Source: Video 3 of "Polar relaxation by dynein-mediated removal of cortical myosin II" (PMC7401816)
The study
The authors film one-cell-stage C. elegans embryos and ask how spindle microtubules and motor proteins influence the contractile actomyosin network at the cell surface during cell division.

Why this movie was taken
It is part of the basic description of myosin II in embryos with no stated RNAi or drug treatment. Non-muscle myosin II is tagged with GFP at its own gene (NMY-2::GFP); grey level shows its signal, brighter meaning more myosin II. Single panel: the midplane of one embryo in anaphase, held inside its eggshell on a coverglass without being flattened. Spinning disk confocal; the methods describe five planes 0.5 µm apart (about 2 µm thick) per time point. Frames are 0.83 s apart; the printed clock runs from 0.0 to 59.0 s. It is not stated whether 0 s is anaphase onset. Scale bar 10 µm. Anterior and posterior are not labelled.

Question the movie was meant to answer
Where is myosin II in the cell during anaphase, at the cortex and in the cytoplasm, and how does its signal behave over seconds?

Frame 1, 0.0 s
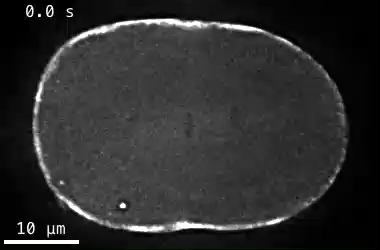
The system is a one-cell *C. elegans* embryo preparing to divide. Beneath its plasma membrane lies a thin actomyosin cortex, in which non-muscle myosin II (NMY-2) assembles into filaments that pull on actin and generate tension. A larger pool of myosin is available in the cytoplasm. From other work, RhoA activation driven by the central spindle concentrates myosin at the equator, while astral microtubules help clear it from the poles; how microtubules and motors do this is the study's question. Here, untreated NMY-2::GFP shows where myosin sits and how it moves.

At 0 s myosin is strongly cortical, with a weaker, finely speckled cytoplasmic pool that is somewhat fainter in one half of the cell. The cortex is already asymmetric: one half and the equatorial flanks are rich in myosin, while the opposite pole has a thin, faint layer. The myosin-rich end is probably anterior, as expected from earlier polarization. Two small myosin spots lie 1-3 µm beneath that richer cortex, one on each side. Shallow indentations near the equator, with thickened myosin, suggest the furrow is starting. A small myosin-poor bar at the cell centre, perpendicular to the long axis, is probably one set of chromosomes excluding myosin. A partner would be hard to see against the fainter posterior cytoplasm, so the bar alone does not stage the embryo, but the starting furrow fits anaphase. The compact bright body near the myosin-rich end is unidentified, perhaps an internalized polar-body remnant or vesicle.

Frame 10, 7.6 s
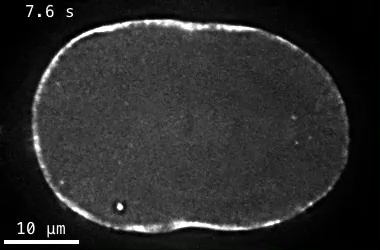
The posterior cortex sheds a piece of myosin II, which travels toward the spindle pole within about 3 s. A bright knob projects inward from the myosin-poor cortex at 0.8-2.5 s, has left it by 3.4 s, and covers about 4.5 µm at roughly 1-2.5 µm/s. It then stops about 3 µm from a faint haze that is probably the posterior centrosome. Linking one faint spot between frames carries some risk, but the four positions lie on a continuous path. Dynein hauling cortical material along astral microtubules would explain the speed and direction; in embryos with a weakened cortex, membrane invaginations are pulled poleward at about 0.9 µm/s (PMC2924899).

Two other clusters lie closer to the pole. One shifts over 1 µm across the long axis, but the haze moves the same way and stays about 2 µm from it, so the cluster is probably riding a rocking spindle pole. The other appears at about 7 s, with no visible path.

The equatorial cortex stays myosin-rich and indents only slightly further on one side. On one anterior shoulder, a diffuse patch of myosin condenses into a thin band, probably as a cortical fold flattens. A second myosin-poor patch lies about 6 µm posterior to the central bar, so the chromosomes have already separated and anaphase is under way.

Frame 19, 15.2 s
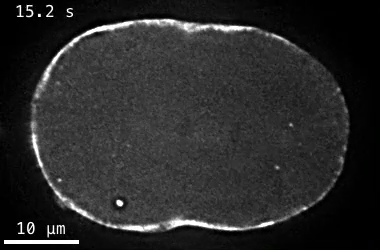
The posterior spindle pole gathers myosin II clusters around itself and carries them as it rocks. The brightest cluster drifts about 1 µm, first brightening and then dimming, and the haze at the probable centrosome shifts by a similar amount in the same direction, so this drift need not be transport. In other work, cortical pulling on astral microtubules makes the spindle rock in anaphase (PMC13712525). The two fainter clusters become hard to follow.

Another cluster does travel by itself. It appears near the lateral cortex at about 9-10 s and moves roughly 1.7 µm toward the pole in 3.4 s (about 0.5 µm/s), then slows almost to a halt about 4 µm from the pole. That burst suits dynein hauling along astral microtubules, although its start at the cortex is not seen and microtubules are not labelled.

The equatorial cortex contracts slowly: both indentations are slightly sharper and remain myosin-rich. At the anterior pole, a stretch of cortex becomes dimmer and more diffuse between two bright arcs, and a small fold or dome stands out on the neighbouring flank. Myosin is probably being redistributed by local contraction there, although tilting of the cortex through the section could also blur the signal.

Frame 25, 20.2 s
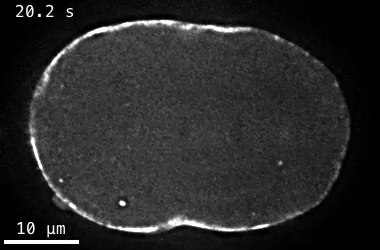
The myosin II clusters now mostly hold their places. The two small spots lying 1-3 µm beneath the anterior cortex have been there since the start, and each shifts by no more than about 0.5 µm, so they show no sustained transport and need not be freshly shed cortex. Of the two posterior clusters, one fades by about 17 s. The other dims and then recovers while creeping about 0.6 µm, and remains 3.5-4 µm from the probable centrosome. That recovery suggests movement through the optical section, so fading alone is weak evidence for disassembly.

The anterior pole keeps its myosin-poor gap between two bright arcs and bulges outward very slightly there, as expected if weakened cortex yields to pressure from contracting neighbours. On the adjacent flank, the earlier fold resolves by about 17 s into a faint dome outside a continuous, bright myosin band. It could be a small bleb or a polar body, which usually lies at the anterior end; its lack of a myosin rim does not settle which.

One equatorial indentation sharpens and its myosin thickens, while the opposite notch smooths out, so early furrowing is lopsided.

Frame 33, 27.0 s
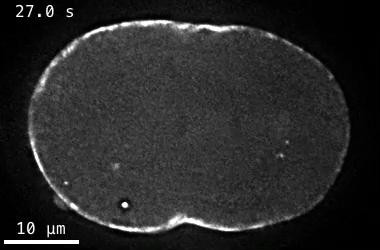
The posterior spindle pole swings back across the cell and takes its attendant myosin II clusters with it, while one further cluster is drawn in from behind. The long-tracked cluster and a second one, visible from about 22 s, each shift about 1 µm in parallel, but the haze at the probable centrosome moves by about the same amount, and they stay about 4 µm and 2 µm from it. Their motion therefore reflects the rocking aster more than travel along it. The third, fainter cluster appears at 24.4 s and covers about 2.3 µm in 2.5 s, closing on the pole at roughly 0.9 µm/s and catching up with the long-tracked one. That speed suits dynein.

The anterior subcortical cluster creeps about 0.6 µm, mostly along the cortex toward the equator. A separate diffuse patch that emerges deeper in the anterior at about 25 s is probably out-of-focus material entering the section. The two myosin-poor patches are now about 7 µm apart, so the chromosomes are still separating.

The deeper equatorial notch advances and sharpens into a V rich in myosin; the opposite side only crumples slightly. Just posterior to this leading notch, the flank cortex loses about 40% of its myosin while the cytoplasm barely dims, so bleaching does not explain the loss. The anterior shoulder cortex becomes patchier, while the polar gap stays thin.

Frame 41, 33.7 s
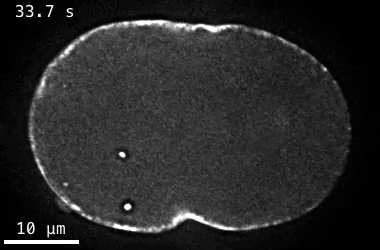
The posterior pole stops swinging, and the myosin II clusters around it stall and fade. The faint late arrival slows about 3 µm from the probable centrosome by 28.7 s, and the two earlier clusters hold about 4 µm and 2 µm from it. All three dim over the next few seconds, and only a trace of one remains by 33.7 s. Disassembly of the NMY-2 clusters near the aster could explain this, as could leaving the section together. In the anterior, the subcortical cluster stays put and dims.

The diffuse anterior patch sharpens within about 2 s into a second compact bright body, moving about 1.7 µm inward overall. It resembles the first, so both are probably persistent inclusions rather than freshly shed cortex, and its motion may reflect flow or transport.

The leading furrow deepens by about 0.4 µm, its V rounding into a myosin-rich arch; the opposite notch sharpens slightly. The posterior flank behind the leading furrow keeps losing myosin, and the anterior polar arc beside that side also dims, so polar and flanking myosin thins while equatorial myosin persists.

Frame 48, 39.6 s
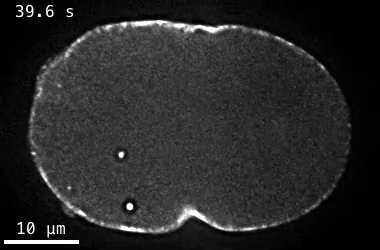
The anterior cortex probably gives way locally and forms a bleb on the shoulder opposite the leading furrow. From about 37 s the flank beside this spot flattens and dips inward. Within 2-3 s a low dome with a thin, patchy myosin rim stands between the dip and the pole, while the bright myosin that lay there breaks up. Probably the contracting cortex pressurizes the cytoplasm, which pushes out weakly supported membrane. In other dividing cells, such polar blebs relieve pressure; a simple cortical fold remains possible.

The leading furrow advances at least 0.5 µm, slightly faster than before, and sharpens again into a myosin-rich V; the opposite side mostly crumples. On the anterior shoulder near the leading furrow, the older dome and the nearby subcortical cluster both shift about 0.6-0.8 µm toward the equator. This suggests surface flow drags adjacent cytoplasm. The posterior shows no clear new clusters.

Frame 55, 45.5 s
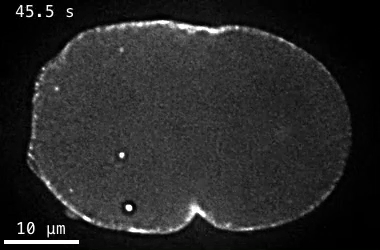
A myosin II cluster leaves the anterior lateral cortex, opposite the leading furrow, and moves rapidly inward. A small bud hangs just beneath the cortex at 42.1-43.8 s, is clear of it by 44.7 s, and has moved about 2 µm by 45.5 s, at roughly 1-1.5 µm/s. The direction, away from the cortex into the cell, and the speed suit dynein pulling along an astral microtubule, though neither is labelled. The cluster near the bleb instead brightens and edges about 0.5 µm toward the pole, so subcortical clusters do not share one motion.

The anterior pole flattens between two protruding corners, and its myosin becomes beaded. The bleb's rim gains bright myosin puncta, as expected if cortex is rebuilding there. At the other corner, the outline splits from the myosin layer beneath, probably a second small bleb. At the opposite end of the cell, the haze at the probable posterior centrosome rocks about 1 µm back the other way, with no clusters around it.

The leading furrow advances about 0.5 µm, narrows and shifts slightly posteriorly, with diffuse myosin ahead of its tip. The opposite side stays shallow and crumpled, so contraction remains lopsided.

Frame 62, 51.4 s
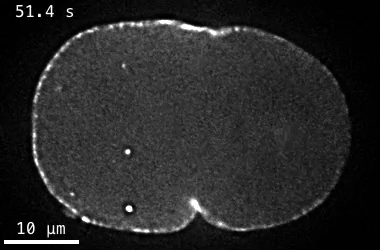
The anterior cortex rounds up again, probably as it regains tension. From about 47 to 50 s both protruding corners retract and the flattened pole rounds up, lined by a nearly continuous row of myosin II beads. This fits bleb healing, in which NMY-2 rebuilds a cortex under bulged membrane and pulls it back. The older dome on the shoulder persists without gaining a myosin rim, which fits a polar body better than a bleb.

The cluster from the anterior lateral cortex keeps moving inward, covering about 2 µm in 6 s. It jumps about 0.7 µm in the first second, pauses, then advances at 0.3-0.5 µm/s. One bright inclusion shifts about 1 µm toward the equator in the same period, in a different direction, so bulk flow alone does not carry the cluster. This longer track strengthens the case for intermittent dynein hauling toward the anterior aster, though microtubules are not visible. The cluster beneath the healed bleb blurs and dims, by dispersal or by leaving the section.

At the leading furrow, the myosin-rich tip lengthens inward by about 0.5-0.7 µm and tilts anteriorly while the outer notch barely deepens, so the furrow's two faces are probably pressing together. Opposite, the crumpled cortex consolidates into a thick myosin band with a slightly deeper notch.

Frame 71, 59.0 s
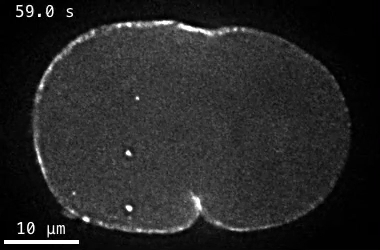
Myosin II clusters in the anterior cytoplasm move inward on separate schedules. The long-tracked one moves another 2 µm inward by 55.6 s, in unequal steps of up to about 0.8 µm/s, then stalls and fades, leaving only a diffuse trace by 58 s. The spot present at 59.0 s is a different cluster: it appears about 2 µm deeper while the first is still visible, sharpens, and creeps roughly 0.5 µm inward. Where it came from is not seen. The two bright inclusions barely move meanwhile, which weakens bulk flow as the cause and favours dynein hauling toward the anterior aster. The stationary cluster beneath the healed bleb stays in place, faint, and is lost only at the very end, so it may just have dropped below detection.

The anterior cortex loses its beaded look. Its myosin blurs into a broader band as one shoulder flattens and the pole draws in slightly, probably a new round of cortical remodelling or tilting through the section.

The leading furrow's myosin-rich tip narrows and extends roughly 0.5 µm while the outer notch does not deepen, consistent with its faces pressing together. Opposite, the myosin band smooths but barely ingresses, so furrowing ends the movie lopsided.

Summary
The embryo divides by contracting an actomyosin cortex. From other work, central-spindle RhoA signalling builds up myosin II at the equator, while astral microtubules help clear it from the poles. At 0 s NMY-2 is rich in the equatorial and probable anterior cortex and sparse at the probable posterior pole. Two myosin-poor patches, probably chromosomes, lie about 6 µm apart within the first seconds and nearly 8 µm apart by 50 s, so the whole movie is in anaphase.

One side of the equator becomes the leading furrow. It is shallow until about 34 s and a sharp myosin-rich V by 45.5 s. Its outer notch then stops deepening at about 2.3 µm while its myosin tip narrows and extends, ending roughly 3.5 µm inside its starting position. The opposite side crumples and ingresses 1 µm or less. Meanwhile the posterior flanks lose most of their myosin above cytoplasmic level (roughly 80%), whereas the cytoplasm dims by only about 16%, so bleaching cannot account for it.

The anterior cortex deforms at about 37-46 s, probably by blebbing, and rounds up by about 50 s. Small myosin clusters leave the posterior cortex early (about 3 s) and the anterior cortex later (about 44 s) and run toward the spindle poles, probably hauled by dynein, though neither motor nor microtubules are visible.

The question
Myosin II is mainly cortical during anaphase, highest at the equator and probable anterior, lowest at the posterior (0.0 s), with a weaker, diffuse cytoplasmic pool. Over seconds, equatorial signal persists and concentrates at the leading furrow (33.7-59.0 s), posterior flanks empty (mostly from 15 to 34 s on the leading side), and the anterior pole thins, becomes beaded (45.5 s) and partly recovers. Discrete cytoplasmic clusters make inward runs at roughly 0.5-2.5 µm/s, pause and fade (3-6, 10-13, 24-28, 44-56 s). Near the posterior pole, slower drifts mostly follow the rocking of the probable centrosome, with the clusters staying at nearly fixed distances of about 2-4 µm from it.

The movie answers location clearly and dynamics well. Detachment is caught twice at this frame rate, once at the posterior cortex and once at the anterior; the origins of the other clusters are not seen. Fading could mean leaving the roughly 2 µm section. Dynein is inferred here, but the same study reports that pole-directed motion was abolished in *dhc-1* and *lin-5* RNAi embryos. Whether cluster removal is enough to clear the cortex is open: in other work the RhoA activator ECT-2 is also displaced from the posterior cortex in anaphase, without needing dynein (PMC9799973). The two large bright bodies and two small stationary anterior spots, present for much or all of the movie, may not be shed cortex.

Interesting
1. Furrowing is strongly one-sided (33.7-59.0 s). I am confident of this in the midplane. It could reflect uneven cortical myosin or feedback between curvature and contractility; in other *C. elegans* work, anillin and septins are needed for unilateral ingression (PMC12013513). End-on imaging of the whole ring, with and without anillin, would test this.

2. Posterior clusters run inward fast but then stop short of the centrosome and ride with it as it rocks about 2 µm across the cell (7-33 s). I am fairly confident of the shared motion, less so of the reason. Clusters may be held by the dense inner aster or its membranes. Tracking myosin with centrosome and membrane markers would test this.

3. The anterior cortex bulges, then rounds up lined by myosin beads (about 37-51 s). Bleb healing is probable, but a cortical fold is possible. It might release pressure produced by equatorial contraction. Imaging membrane and F-actin markers together would show whether membrane detaches, and laser-cutting the cortex would measure local tension.

4. Two large, bright, persistent bodies lie in the anterior cytoplasm, and barely move late in the movie while a small cluster travels. I am confident they behave differently, but not of their identity. They may be autofluorescent inclusions, internalized polar-body remnants or vesicles. Imaging embryos without GFP, and adding membrane and DNA markers, would distinguish these.

